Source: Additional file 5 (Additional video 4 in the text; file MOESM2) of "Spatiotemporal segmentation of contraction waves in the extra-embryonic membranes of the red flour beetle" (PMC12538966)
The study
The authors image living embryos late in development by light-sheet microscopy and build a computational pipeline to measure how the extra-embryonic membranes (amnion and serosa), the thin epithelia around the embryo, move.

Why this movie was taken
It maps local tissue convergence and expansion over the whole surface. The embryo appears to be the nuclear-labelled one (mRuby2-tagged anti-histone H2A/H2B nanobody; nuclei dark on light grey), imaged from four sides. Its surface was unrolled into a flat 360° cylinder map, with the ventral side in the middle; posterior seems to be at the bottom. The left and right edges join on the embryo. Distances are distorted towards top and bottom. Black arrows: displacement between consecutive frames from particle image velocimetry. Green: negative divergence (vectors converge). Orange: positive divergence (vectors spread). The number on top appears to be the frame; frames are 3 min apart. No scale bar.

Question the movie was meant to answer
Where on the membrane surface does tissue locally converge or expand, and how do these places change over time?

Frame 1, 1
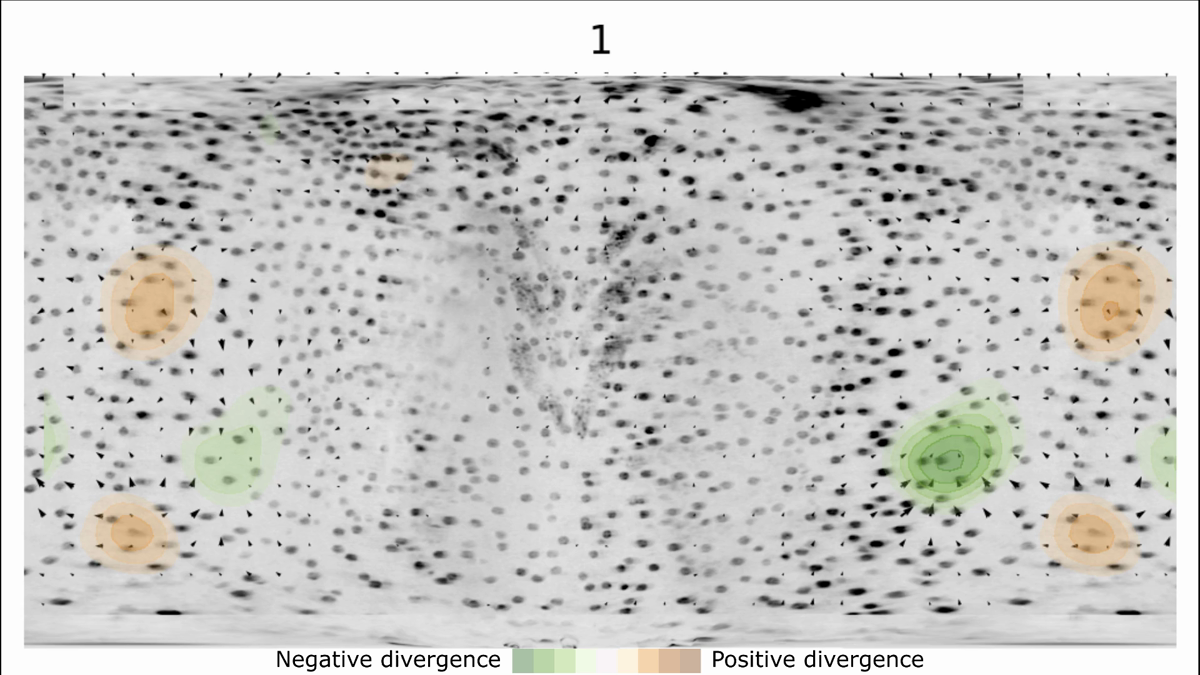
The serosa, a thin epithelium of large flat cells, encloses the late Tribolium embryo, with the amnion beneath it ventrally. In earlier work on this beetle, the two membranes rupture near the anterior ventral side late in development. They then fold back dorsally, driven largely by serosal contraction, while the embryo's flanks close over the back. Such contraction usually relies on actomyosin, but only nuclei are labelled here. The experiment asks where neighbouring membrane regions draw together or spread over each 3-minute step.

For now the membrane looks intact: well-spaced nuclei span the map with no clear opening. The small, crowded nuclei forming a V along the ventral midline probably belong to embryonic tissue, perhaps legs, showing through it. The ventral membrane is nearly still, while the dorsal membrane spreads in two patches, one mid-trunk and one toward the posterior. Tissue converges on both posterior dorsolateral flanks, more strongly on one. The paired patches near the map's edges seem to be the same regions shown twice, because the unrolled surface overlaps itself.

This pattern would fit local contraction of the flanks stretching the dorsal membrane, but embryonic movement underneath could also produce it, and one interval cannot distinguish a pulse from sustained flow.

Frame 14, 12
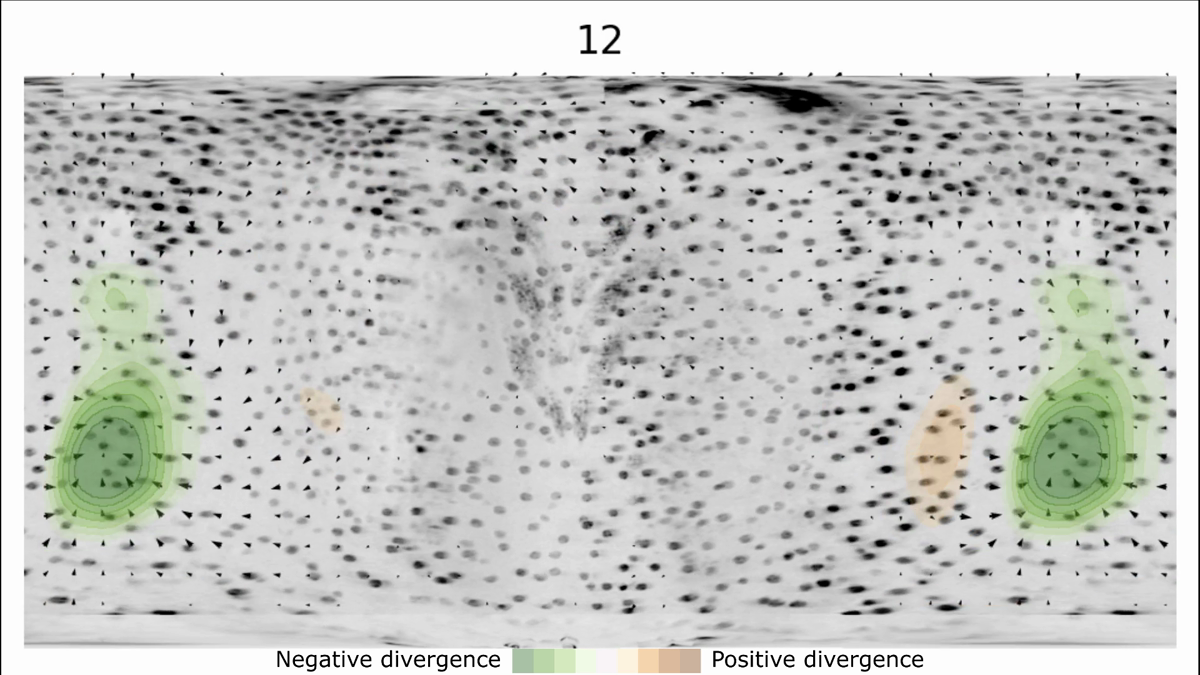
The dorsal and posterior dorsolateral tissue is pulsing: patches draw together, then spread again, without lasting rearrangement. On the more active posterior flank, the region that converged at first was spreading strongly by clock 5, converged at 8 and spread again at 10. It now spreads weakly as tissue gathers strongly beside it on the dorsal side. Each reversal takes roughly 6–9 minutes or less; faster cycles could be missed at 3-minute sampling.

The membrane nuclei keep almost the same arrangement over these 33 minutes, and the ventral membrane and the V stay nearly still. So the first note's flank convergence was a passing phase, not sustained flow. Neighbouring patches often change in opposite senses, as expected in a continuous sheet where a shortening area stretches the next.

Rhythmic actomyosin contraction in the serosa could drive this, but so could contractions of the yolk or embryo beneath, passively deforming the membrane; nuclear labelling cannot separate them. No rupture is visible.

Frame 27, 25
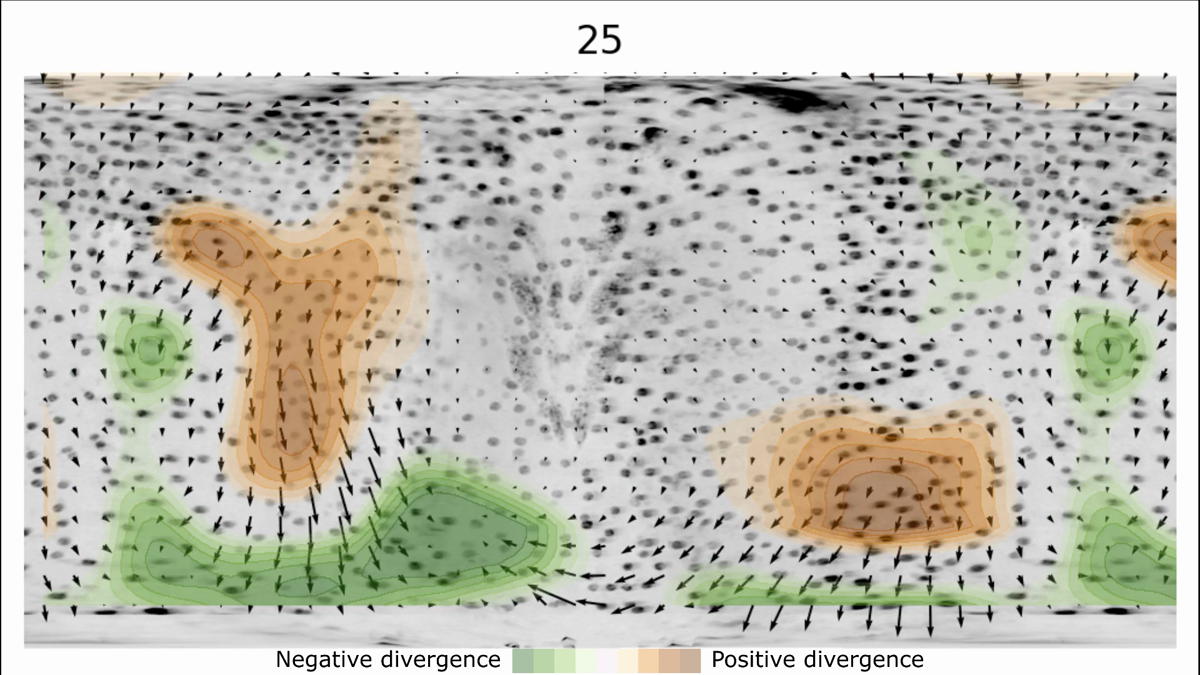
The posterior half of the membrane is now shifting toward the posterior pole in a coordinated surge, much larger than the earlier pulses. Up to clock 23, pulsing continued: the more active posterior flank converged at 13–14, spread at 16, converged at 18–19, spread at 21 and converged at 23, while dorsal mid-trunk tissue drew together at 21 and 23. By clock 25 that flank and part of the dorsal mid-trunk have flipped to spreading. Long vectors run posteriorly along both flanks, leaving stretched tissue behind them, while tissue converges near the posterior end, partly where the map distorts distances. Flow across the posterior ventral side is lopsided, toward the other flank.

The ventral V and the membrane over it barely move, which argues against simple sliding of the whole embryo, though a tilt remains possible. A strong contraction near the posterior end, or the embryo or yolk shifting beneath, could pull the membrane this way. Nuclei keep their arrangement and no opening is visible, so one interval cannot show that withdrawal has begun.

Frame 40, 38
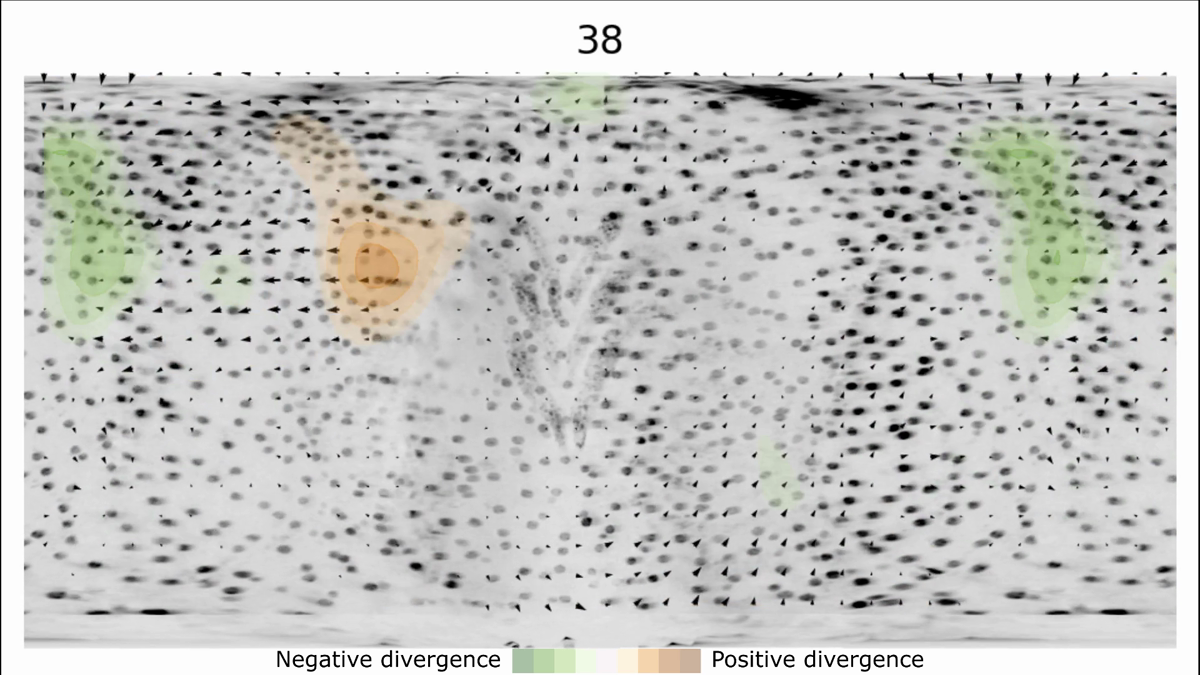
The posterior surge was transient: the membrane slid toward the posterior pole until about clock 27, then rebounded. By 29 the flow on both flanks had reversed, with tissue gathering midway along the flanks and spreading near the posterior end, where it had converged. The return weakened by 31, so surge and rebound together took about 20 minutes or less. This fits a contraction followed by relaxation and elastic recoil of a stretched sheet, though the embryo or yolk shifting beneath and back would look similar.

Smaller movements then moved to the dorsal and anterior trunk. Dorsal mid-trunk tissue converged strongly at 34. At 36 and 38 the anterior part of the flank opposite the early pulsing one spreads while its tissue moves dorsally, toward a converging patch on the anterior dorsal side. The posterior half is now nearly still.

The V looks crisper, so the embryonic tissue may have moved closer to the surface. Nuclei remain similarly arranged and no opening is visible, so the surge was not sustained withdrawal.

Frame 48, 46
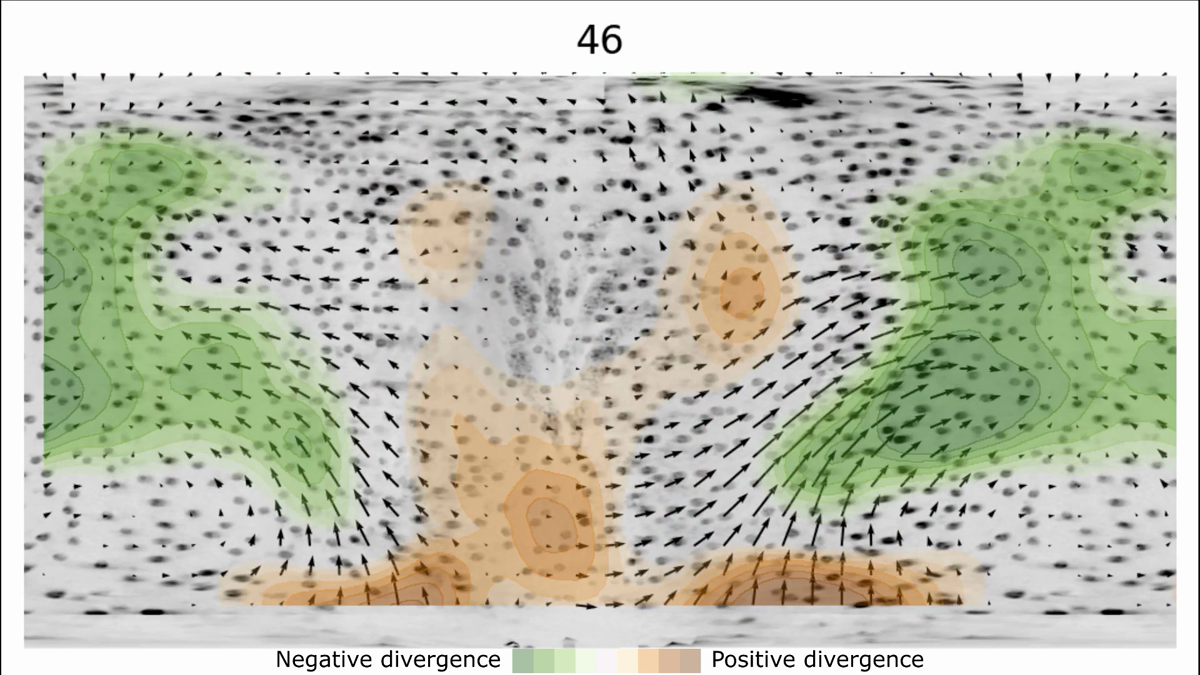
The membrane has gone through a second, larger surge and is now recoiling dorsally and anteriorly. After a quiet start, dorsal mid-trunk tissue drew together at 40–41, while the flank opposite the early pulsing one began moving ventrally and posteriorly. By 42–43 both flanks were streaming toward the posterior ventral side and posterior end, where tissue converged while the mid-flanks stretched. By 45 the pattern had flipped, first along the ventral edge of the flank that started first. At 46 the posterior ventral side and posterior end spread, while dorsal and dorsolateral tissue draws together broadly.

This is the same surge-and-rebound as at 25–29, but it now recruits more of both flanks and the posterior ventral membrane. A ventral-posterior contraction followed by elastic recoil would fit; active dorsal contraction could add to the return. In side-view projections of this embryo, the legs under the V shift less than about 2 µm per interval, mainly sideways, while the later flank moves up to about 6 µm. A large embryo shift is therefore unlikely to drive the membrane, though yolk movement could. The membrane over the anterior V stays almost still, perhaps because it is held there. No opening is visible, so this is still not evident withdrawal.

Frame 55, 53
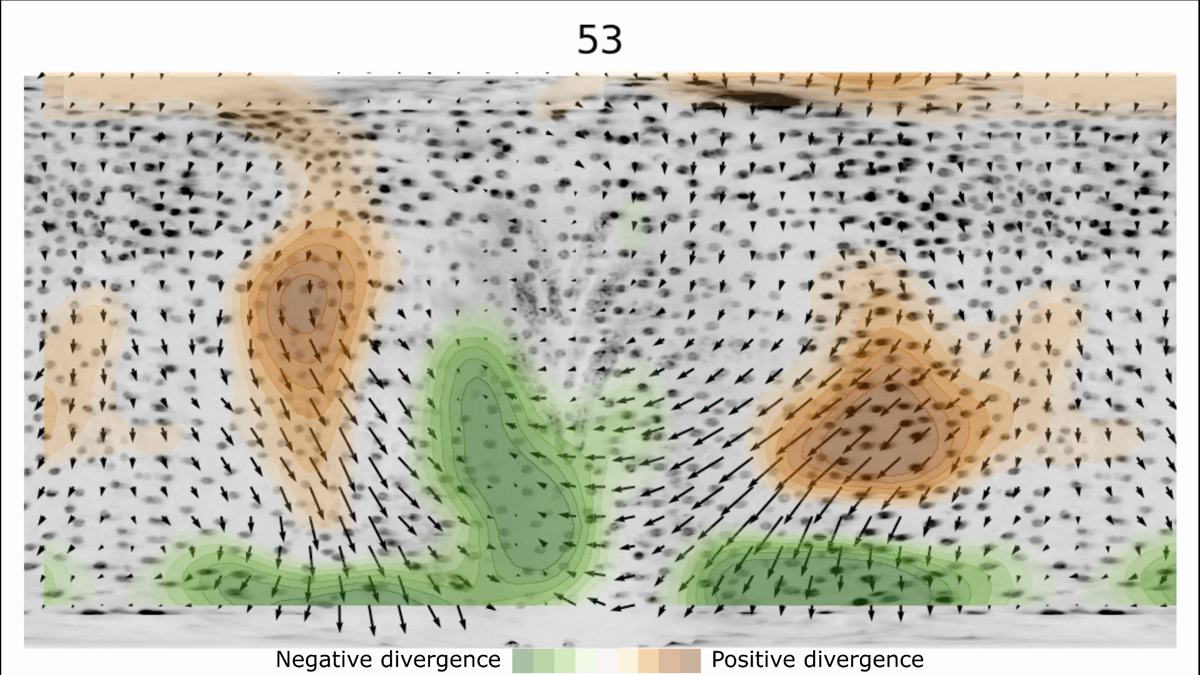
The membrane has finished its recoil and entered a third surge, so the large movement is recurring. Flow toward the dorsal side persisted through 47, stretching tissue along both sides of the V and crowding nuclei on the flanks, then faded by 49. At 51 one flank reversed toward the ventral side while the other was still moving dorsally; by 53 both stream ventrally and posteriorly. The mid-flanks spread again, while the posterior ventral side and posterior end converge.

Opposite flanks converging on the ventral side cannot come from a simple roll of the embryo, though a roll could have contributed at 51. The staggered start suggests that contraction begins on one side and spreads or pulls the other along, but movement beneath could do the same. The surges, near 25, 42–43 and 53, may be coming closer together, and dorsal and anterior tissue now also drifts posteriorly. Ventral nuclei look sparser, probably from stretching; no clear opening marks rupture.

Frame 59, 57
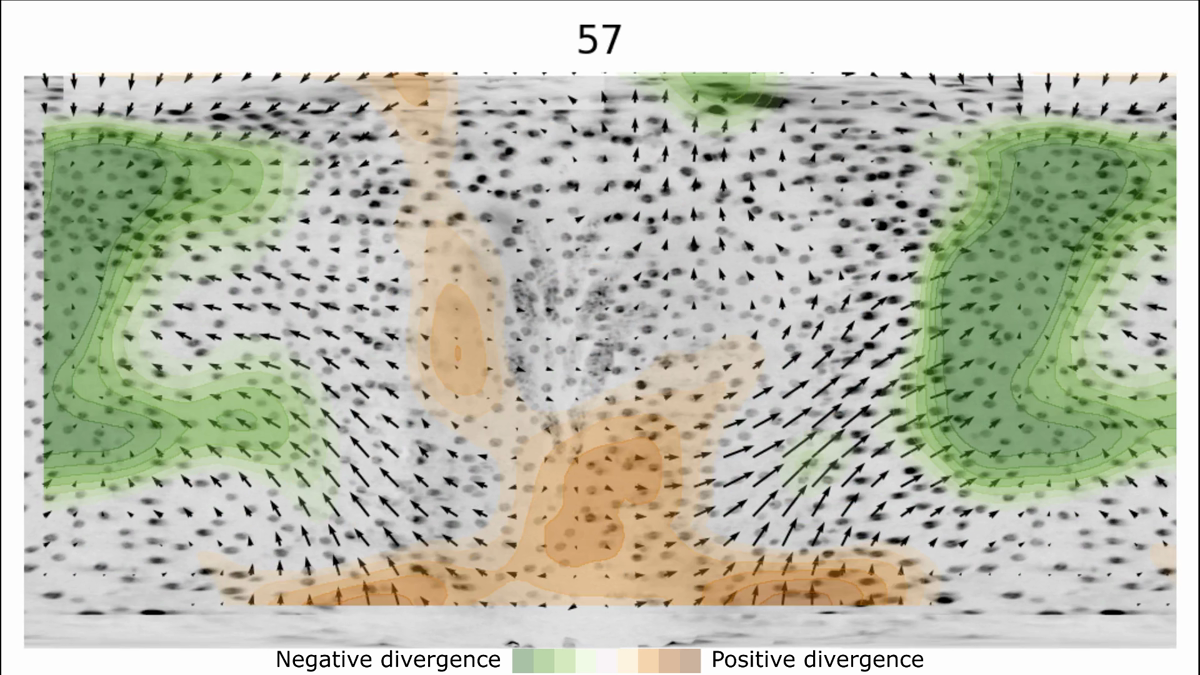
The membrane has turned from its third surge into a recoil that draws tissue together along most of the dorsal trunk, a longer stretch than any single patch at 53. The flanks do not turn together. By 55 one already moves dorsally, while the other still pushes ventrally and crowds tissue beside the V. On that later flank the posterior part reverses at 56 and the anterior part by 57, so reversal passes from posterior to anterior. Now both flanks stream dorsally, and the posterior ventral side and posterior end spread.

A brief roll of the embryo could explain the opposed flanks at 55, but not both moving dorsally at 57. A contraction that travels along the sheet, followed by elastic recoil, would fit; dorsal contraction or movement beneath could contribute.

The V remains nearly still, but membrane beside its anterior part now moves anteriorly, so any anchorage is local. No opening is visible: this is another reversible cycle, about 30 minutes after the second, rather than evident withdrawal.

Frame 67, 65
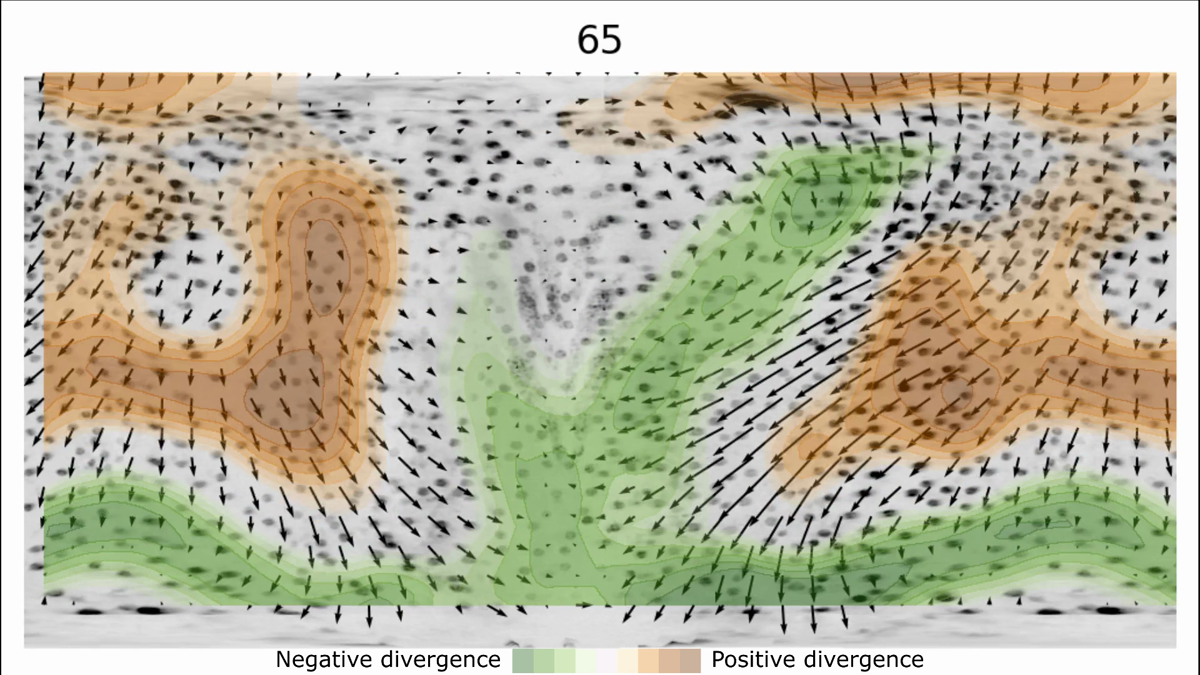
The membrane has ended its recoil and launched a fourth surge, now reaching right around the trunk. The recoil lasted longer on one flank: at 58 that side still streamed dorsally, stretching tissue beside the V, while the opposite flank had nearly stopped. By 60–62 flow was weak, with tissue still gathering on the posterior dorsal flank. By 64 both flanks had reversed toward the ventral and posterior sides, and at 65 the flank that stopped last moves fastest, squeezing tissue along its side of the V.

Dorsal tissue now moves posteriorly too, so a converging belt encircles the posterior end and a stretched band lies ahead of it. That suggests a ring-like posterior contraction pulling the sheet, though the embryo or yolk shifting posteriorly could contribute, and map distortion affects values near the pole. The surge follows the third by about 33 minutes, similar to the previous gap, so the earlier hint of steadily shortening intervals is not supported. The V stays in place and no clear opening is visible.

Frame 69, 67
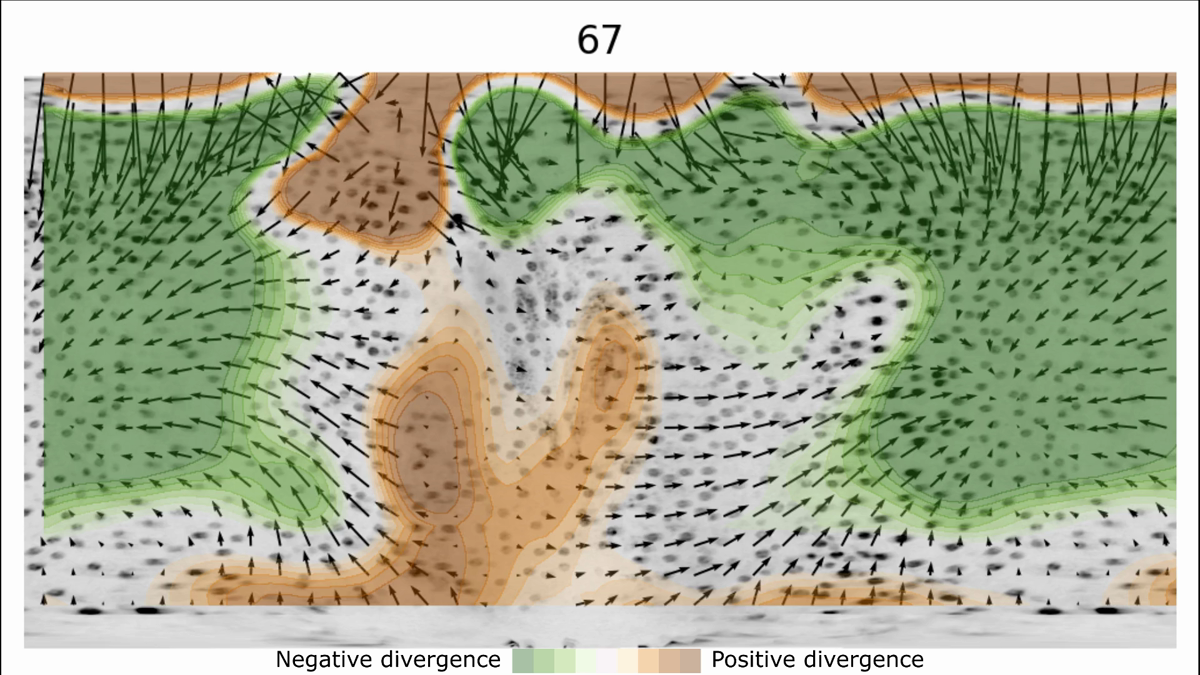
The membrane has turned from its fourth surge into a recoil. One flank was already moving dorsally at 66, while the faster flank still pushed ventrally and posteriorly. By 67 both stream dorsally, spreading tissue beside the V and at the posterior end, and nearly the whole dorsal and dorsolateral surface converges.

What is new is a set of long vectors sweeping posteriorly from the anterior end, which no earlier cycle showed on this scale. Rupture there would release the stretched sheet, but so far nothing shows it: nuclei still fill the anterior end, no torn edge is clear, and side-view projections of this embryo show membrane nuclei still enclosing the head. The wrapped embryo drawing back inside the eggshell could produce the same sweep. The vectors may also blend neighbouring intervals, because the anterior nuclei themselves have hardly moved yet, and the crossing ones near the pole may be tracking errors in the distorted map. Strong spreading on one anterior ventrolateral side is therefore not evidence of a gap. Persistence of the sweep, and loss of nuclei from over the head, would be separate tests for movement and rupture.

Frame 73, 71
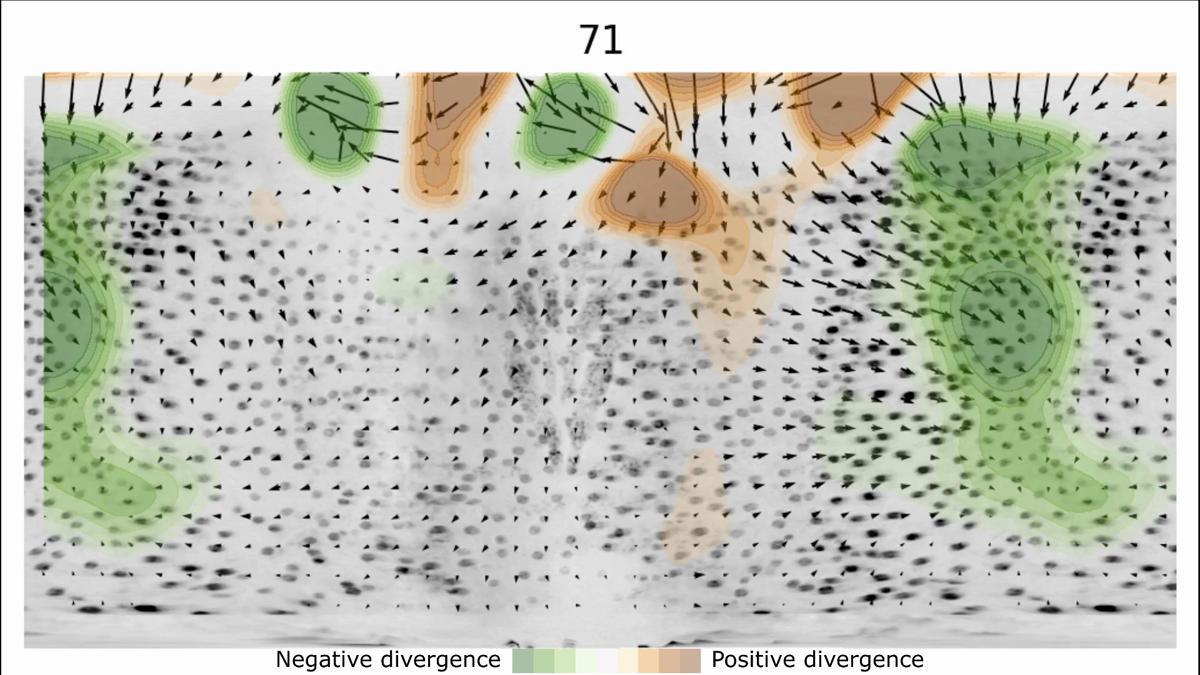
The embryo, apparently still wrapped in its membranes, has drawn back from the anterior end of the eggshell. At 68–69 anterior tissue streamed posteriorly and tissue converged across nearly all of the dorsal trunk. In side-view projections the covered head end drops back about 15 µm in one interval near 68–69 and about 20 µm by 71. The flow weakened at 70, and by 71 convergence has narrowed to a dorsal band, fed mainly by one flank while the other has almost stopped, as the recoil of the fourth surge ends.

The anterior end of the map is now pale and nearly empty, but the projections show as many membrane nuclei over the head as before. The map there is therefore mostly sampling space vacated inside the shell, not bared embryo, and its crossing vectors are unreliable. The persistent sweep thus shows retraction, not rupture.

Nuclei crowd anteriorly and dorsolaterally, and the V has moved about 4 µm posteriorly with its paired arms sharper. A shortening serosa could press the wrapped embryo backward, probably through actomyosin; shortening of the embryo itself could also contribute. A break confined to the amnion could escape nuclear imaging.

